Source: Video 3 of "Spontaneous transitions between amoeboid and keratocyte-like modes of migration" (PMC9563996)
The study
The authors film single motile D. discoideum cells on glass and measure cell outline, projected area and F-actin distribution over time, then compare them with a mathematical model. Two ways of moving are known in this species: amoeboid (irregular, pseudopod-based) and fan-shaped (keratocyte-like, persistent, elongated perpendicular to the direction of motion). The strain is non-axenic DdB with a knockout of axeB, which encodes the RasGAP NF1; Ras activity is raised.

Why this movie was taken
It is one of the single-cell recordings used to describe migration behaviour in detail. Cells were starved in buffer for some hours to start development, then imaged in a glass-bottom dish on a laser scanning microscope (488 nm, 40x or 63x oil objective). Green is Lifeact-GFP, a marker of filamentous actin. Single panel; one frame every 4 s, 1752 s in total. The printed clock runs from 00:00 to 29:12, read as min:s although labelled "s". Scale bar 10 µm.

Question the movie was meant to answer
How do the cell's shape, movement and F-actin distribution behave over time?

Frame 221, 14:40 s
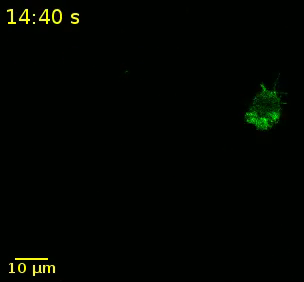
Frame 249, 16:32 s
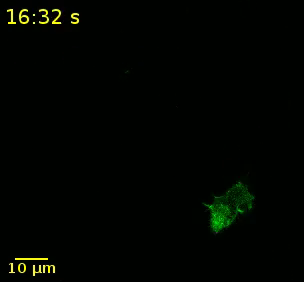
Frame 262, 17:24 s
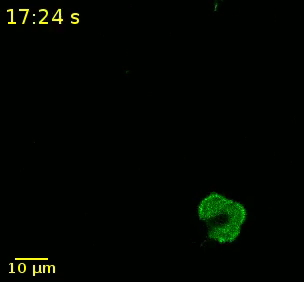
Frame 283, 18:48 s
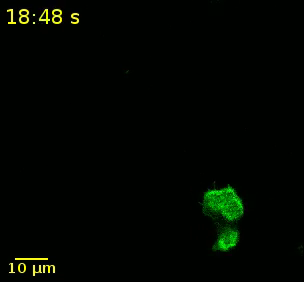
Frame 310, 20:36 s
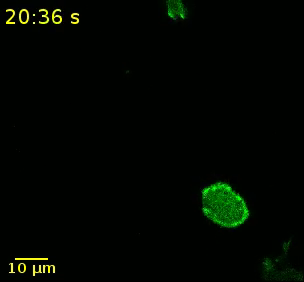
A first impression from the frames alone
The change of migration mode starts in mid-body, not at the leading edge, just after an unusually fast pull-in of the rear. At 16:32 F-actin is densest in the leading half. By 16:40 a dense patch lies at the junction between front lobe and body. The leading lobe then dims and withdraws while the mid-body territory takes over and hollows (horseshoe at 17:24). So the cell does not simply widen its existing pseudopod. A new ventral territory replaces it. The igniting frames directly follow about 13 µm of travel in 20 s and a forked front. Guess: the sudden gathering of membrane and cortex, or merging of two Ras/PI3K patches, pushed the excitable patch past a critical size. NF1 loss could lower that threshold. Ventral waves are known in Dictyostelium. What is new to ask here is whether a mechanical event triggers the mode switch.

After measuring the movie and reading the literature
Crawling amoeba's switch grows from its stalled front
In one amoeba the actin patch that seems to start its switch to a spread, fan-like shape in mid-body most likely descends from the patch of the advancing lobe, which stayed put on the glass while the tip ran ahead; an unusually fast run came just before, but three of four switches scored in two sister recordings had none.

The tests that would settle this cannot be run on these files: z-stacks, a Ras or PIP3 reporter, perturbation, and a survey of the authors' 48 switches. What follows rests on six onsets in three cells.

An NF1-null Dictyostelium cell crawls irregularly for about 16.5 min, then within half a minute becomes a flat cell covered below by an actin wave. The first reader proposed a new mid-body territory, set off by a sudden pull-in of the rear.

The fast run is real: 13.4 µm in 20 s at frames 244-251, median 2.4 µm, without stage drift. It was not just rear retraction. The front ran first, stretching the cell to 18 µm; the rear then jumped 9 µm in 8 s. From 245 to 251 front and rear moved 15 and 17 µm.

The dense patch does lie in the body at frames 251-252, but it is probably not new. In laboratory coordinates it stays within about 1.6 µm from frame 249, when it filled the lobe, to 256, and successive patches overlap by 58-75%, two to three times chance. The tip outran it, dimmed and withdrew; the patch then spread and hollowed. Four measurements weaken this: near-chance overlap at 247-248, a split patch at frame 250 with the strictest threshold, a backward step from 250 to 251, and a rather deep patch at 251. A new focus beside the lobe patch remains possible, about 30%.

In Videos 1 and 2, one of five onsets clearly began inside the body: at Video 1 frames 125-128 a patch without an ancestor grew from 2 to 21 µm2 in 4 s as the lobe dimmed, with no fast run before (2.9 µm, 47th percentile). Three grew from edge patches; one is unclear. Only one of four scored onsets followed a fast run, and seven of seven other fast episodes in the main movie led to no switch. None of those was as fast as 13.4 µm, and an unscored onset has a peak of about 6 µm before it, so a small effect, or one of extreme runs only, is untested.

The paper says that actin patches in this strain grow into waves and attributes switching to noise; its Fig. 4 starts at frame 252, after the origin. Single-site ignition, spread and hollowing are known from latrunculin recovery, and a threshold has been modelled.

My reading is ordinary wave nucleation from a stalled front patch, about 60%. The position and timing are seen; the cause of growth is untested, and a mechanical trigger is not supported.

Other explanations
(1) A separate ventral focus beside the lobe patch. For: two maxima at frame 250, deep position; Video 1 shows such a case (no ancestor at 125, 2 to 21 µm2 from 126 to 127, lobe dimming). Against: overlap and near-fixed position. About 30% for this event; clear in 1 of 6 onsets.
(2) Fast run or rear snap as trigger. For: this onset follows the fastest run; Video 1 frame 397 follows a 9.0 µm run; a plot shows a peak of about 6 µm before the unscored frame-447 onset. Against: 3 of 4 scored onsets in Videos 1-2 had 2.5, 2.9 and 1.8 µm (25th, 47th, 5th percentile); 7 of 7 other fast episodes in the main movie (6.3-8.5 µm) led to no switch, hot area at most 33 µm2 in the next minute. None of those reached 13.4 µm, so an effect of extreme runs is untested. Area lost in 8 s before onset was only the 92nd percentile of this cell. Run and growth overlap in time, so the patch may drive the run. About 15% as a contributor here, under 10% as a rule.
(3) Merging of two front patches. For: fork. Against: second prong fading (5.7 to 1.9 µm2, 246-247) and not in the main lineage. About 7%; can overlap with the others.
(4) Change of focus or contact. The cell dims at 236-240 and brightens again, which may inflate speed; it does not explain a dense patch and dim lobe in the same frame. Under 5% for the patch.

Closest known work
Nearest: PMC9563996 (opened), same event; nucleation and growth from actin patches reported. Next: PMC3199247 (opened, passages): ignition at single sites by amplified fluctuations, spread over the whole underside, then a toroid by central actin loss; cells recovering from latrunculin, not a migrating NF1-null cell.
PMC3669376 (opened, passages): model, waves start when local actin activity passes a threshold.
PMC8666840 (opened, passages): migration modes as waves, with traction forces.
PMC6799977 (opened, passages): mode transitions from coupled waves and mechanics in a model.
Search abstracts only: PMC5154761 (Ras deregulation enlarges patches), PMC8415421 (shear activates signalling), PMC4900667 (membrane tension limits actin in neutrophils).
Left as new: only the detail that one switch's nucleus was a stalled front patch overrun by the body, and that 1 of 6 onsets began inside the body away from the lobe.

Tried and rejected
Stage drift, repeated frames: rejected. Rear retraction as sole source of displacement: rejected. Fast run as a general predictor: not supported, few events. Small cell area before onset: no pattern (percentiles 51, 12, 39, 100, 97). Merging: not in the lineage. Video 1 frame 447: lineage overlap 0.22 against 0.32 by chance, so its origin is unclear; my first version wrongly counted it as edge-grown. Failures: first speck test repeated; a crop of Video 1 missed the cell and was replaced by a check. Thresholds were set by hand; onsets were found at one hot-area threshold (50 µm2). Video 7 was judged only by a bright-area count.

